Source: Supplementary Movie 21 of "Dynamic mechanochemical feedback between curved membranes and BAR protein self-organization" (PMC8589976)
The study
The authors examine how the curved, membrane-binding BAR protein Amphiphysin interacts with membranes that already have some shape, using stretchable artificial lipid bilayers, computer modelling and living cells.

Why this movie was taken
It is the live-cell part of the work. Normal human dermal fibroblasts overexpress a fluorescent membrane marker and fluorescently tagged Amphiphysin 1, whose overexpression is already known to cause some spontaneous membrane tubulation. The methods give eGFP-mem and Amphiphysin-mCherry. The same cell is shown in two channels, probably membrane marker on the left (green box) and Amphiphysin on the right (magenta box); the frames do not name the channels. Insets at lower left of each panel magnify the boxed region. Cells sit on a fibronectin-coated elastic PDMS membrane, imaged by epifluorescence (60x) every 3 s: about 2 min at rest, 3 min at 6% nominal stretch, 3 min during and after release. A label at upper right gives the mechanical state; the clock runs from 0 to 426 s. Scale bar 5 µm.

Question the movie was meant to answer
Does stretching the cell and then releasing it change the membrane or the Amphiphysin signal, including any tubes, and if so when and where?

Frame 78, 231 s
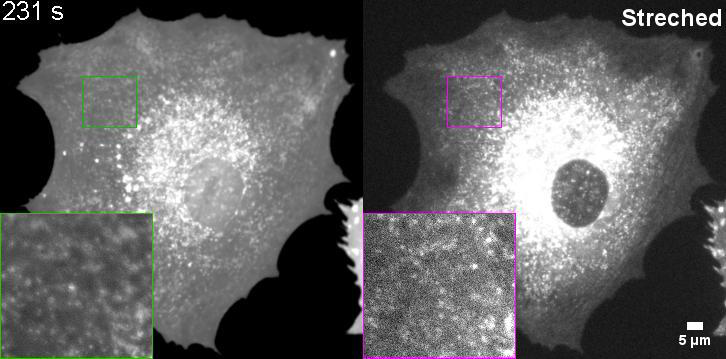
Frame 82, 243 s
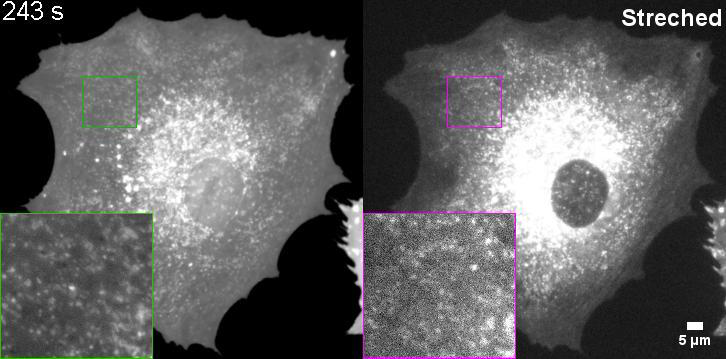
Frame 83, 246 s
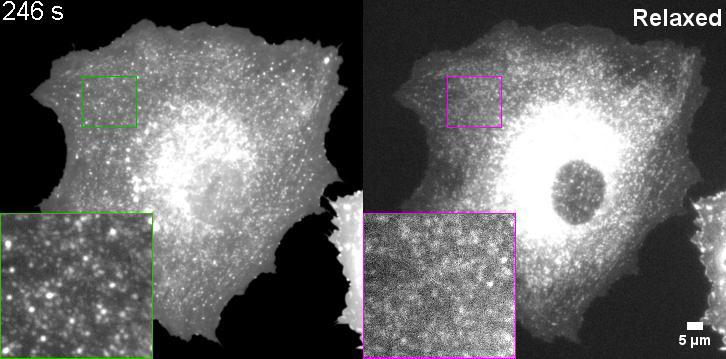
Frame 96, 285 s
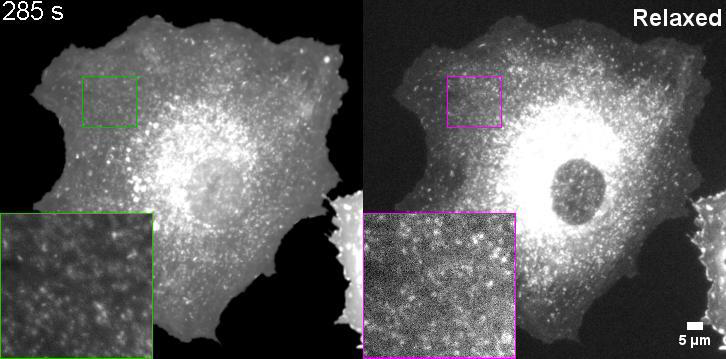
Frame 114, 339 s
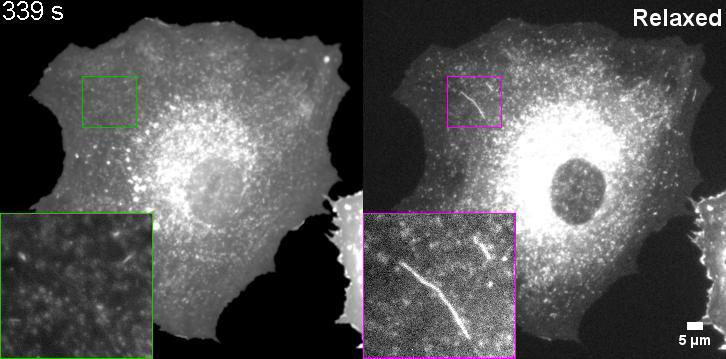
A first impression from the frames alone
Amphiphysin tubulation falls in a delayed window after release, not at the moment of greatest surplus membrane. Seen: no tubule is clearly born during about 2 min of rest (one already existed at 0 s) or 2 min of stretch. Three start between about 288 and 321 s, roughly 42-75 s after release. No long one starts in the last 100 s, although short dashes still appear. Reservoirs peak at 246-252 s, and by 285 s their excess membrane signal has roughly halved. Inference: low tension and spare area alone do not trigger tubes at once. A slower step may be limiting, such as coat build-up, conversion of shrinking reservoirs, or actin clearance or reassembly. One cell with few events, so chance remains possible.

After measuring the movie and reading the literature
Tubes also start before and after the window
Of the five clearest Amphiphysin tubes that start after this one stretched cell is let go, three begin 42-75 seconds later, but one begins within about 3-12 seconds and one about two minutes later, so there is no exclusive delayed window, although some extra births inside it cannot be ruled out.

What cannot be tested comes first: there is one cell, no unstretched partner, and no actin or tension signal, so neither the cause of any delay nor its generality can be judged.

The first reader saw three Amphiphysin tubules start 42-75 s after release and proposed a delayed window set by a slow step. The three births are real. The longest appears at 288-291 s, reaches about 13 um by 351 s at roughly 0.2 um/s and shrinks away; a second boxed one appears at 318-321 s and a right-margin one by about 309 s. Membrane spots jump at 246 s and lose half that jump by 285 s.

The window is not exclusive. Rod B at the upper edge, absent under stretch, is 1.6 um at 249 s and 2.9 um by 279 s, so it starts at the reservoir peak. Rod Z grows from a spot to about 3.3 um between 363 and 381 s and returns to a spot by 399 s, inside the 100 s said to lack long births; it is close in length to the second boxed tubule. Neither has a matching rod in the membrane channel. Thus 3 of 5 clear tubes fall in the window, one before, one after.

The automated census is divided. In 6 of 12 detector settings the window holds more births than an even rate predicts (P 0.013-0.056), and the longest class has none in the first 42 s, three in the window and four to six later (P 0.14-0.25). Four high-contrast settings show no enrichment (P 0.43-0.64). The loose settings admit merged spots, and focus shifts at release, but a mild excess of births, or a delay of long tubes only, is not excluded.

My best account is scatter of few births, plus growth time, seen mainly through the authors' inset (about 60%). This is inference. A slow step for long tubes is the main rival (20-25%).

The source paper's Fig. 4a already shows this cell in the order reservoirs, tubulation at 84 s, resorption; Fig. 4c reports more tubes after release (n = 22), and the text gives nucleation near reservoirs and a similar speed. Births were counted in 90 s slots, so I found no timing distribution. Earlier work covers near-instant reservoirs with resorption in about 2 min and lagged actin recruitment. What is left as new is the list of birth times in a single cell, which is of low interest without more cells.

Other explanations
1. A slow step (for example coat build-up) delays or favours LONG tubes 40-75 s after release. For: 0 longest-class births in the first 42 s versus 3 in the window; mild enrichment in 6 of 12 settings; Amphiphysin spots precede long tubes; coverage threshold in the paper's bilayers. Against: rod B at once, rod Z late, 4 of 4 high-contrast settings flat, P 0.14-0.25 for the longest class. About 20-25%.
2. Actin clearance or reassembly. For: lagged actin recruitment in the same cell type. No actin signal here: untested. About 5%.
3. Shrinking reservoirs convert into tubes. For: the paper reports origins near reservoirs. Against: no membrane spot is visibly consumed along the long tubule and B starts at the reservoir peak. About 5%.
4. Focus or contrast artefact. Focus varies and may contribute to the loose-detector counts; it does not explain B or Z, which grow and shrink locally. About 5%.

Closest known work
Nearest: PMC8589976 (source; opened). Same cell, same order of reservoirs then tubes then resorption, matching speed. Left over as new: only the individual birth times in this one cell (a rod within 3-12 s, another at about 123 s).
PMC4490354 (opened by passage): reservoirs form almost instantly and are actively resorbed in about 2 min; no Amphiphysin in the passages read.
PMC10569792 (opened by passage): same cell type; actin, ezrin and IRSp53 lag the evaginations; no Amphiphysin tubes in the passages read.
PMC4455092 (abstract only): simulated low tension promotes N-BAR assembly.

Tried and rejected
First detector run failed on a library argument. Loose detector tracks caught cell edges and merged spots. The strict single-setting census was replaced by 12 settings because its own births (4, 10, 12) leaned toward the first reader. My earlier use of rising objects per frame as evidence against a window is withdrawn, since occupancy is not birth rate. Sites D, E, H, I, J and lower right were not convincing tubes. Late boxed values for tubule 2 after 375 s in a check are the box border, not a tube. Bilayer movies cannot test the delay.

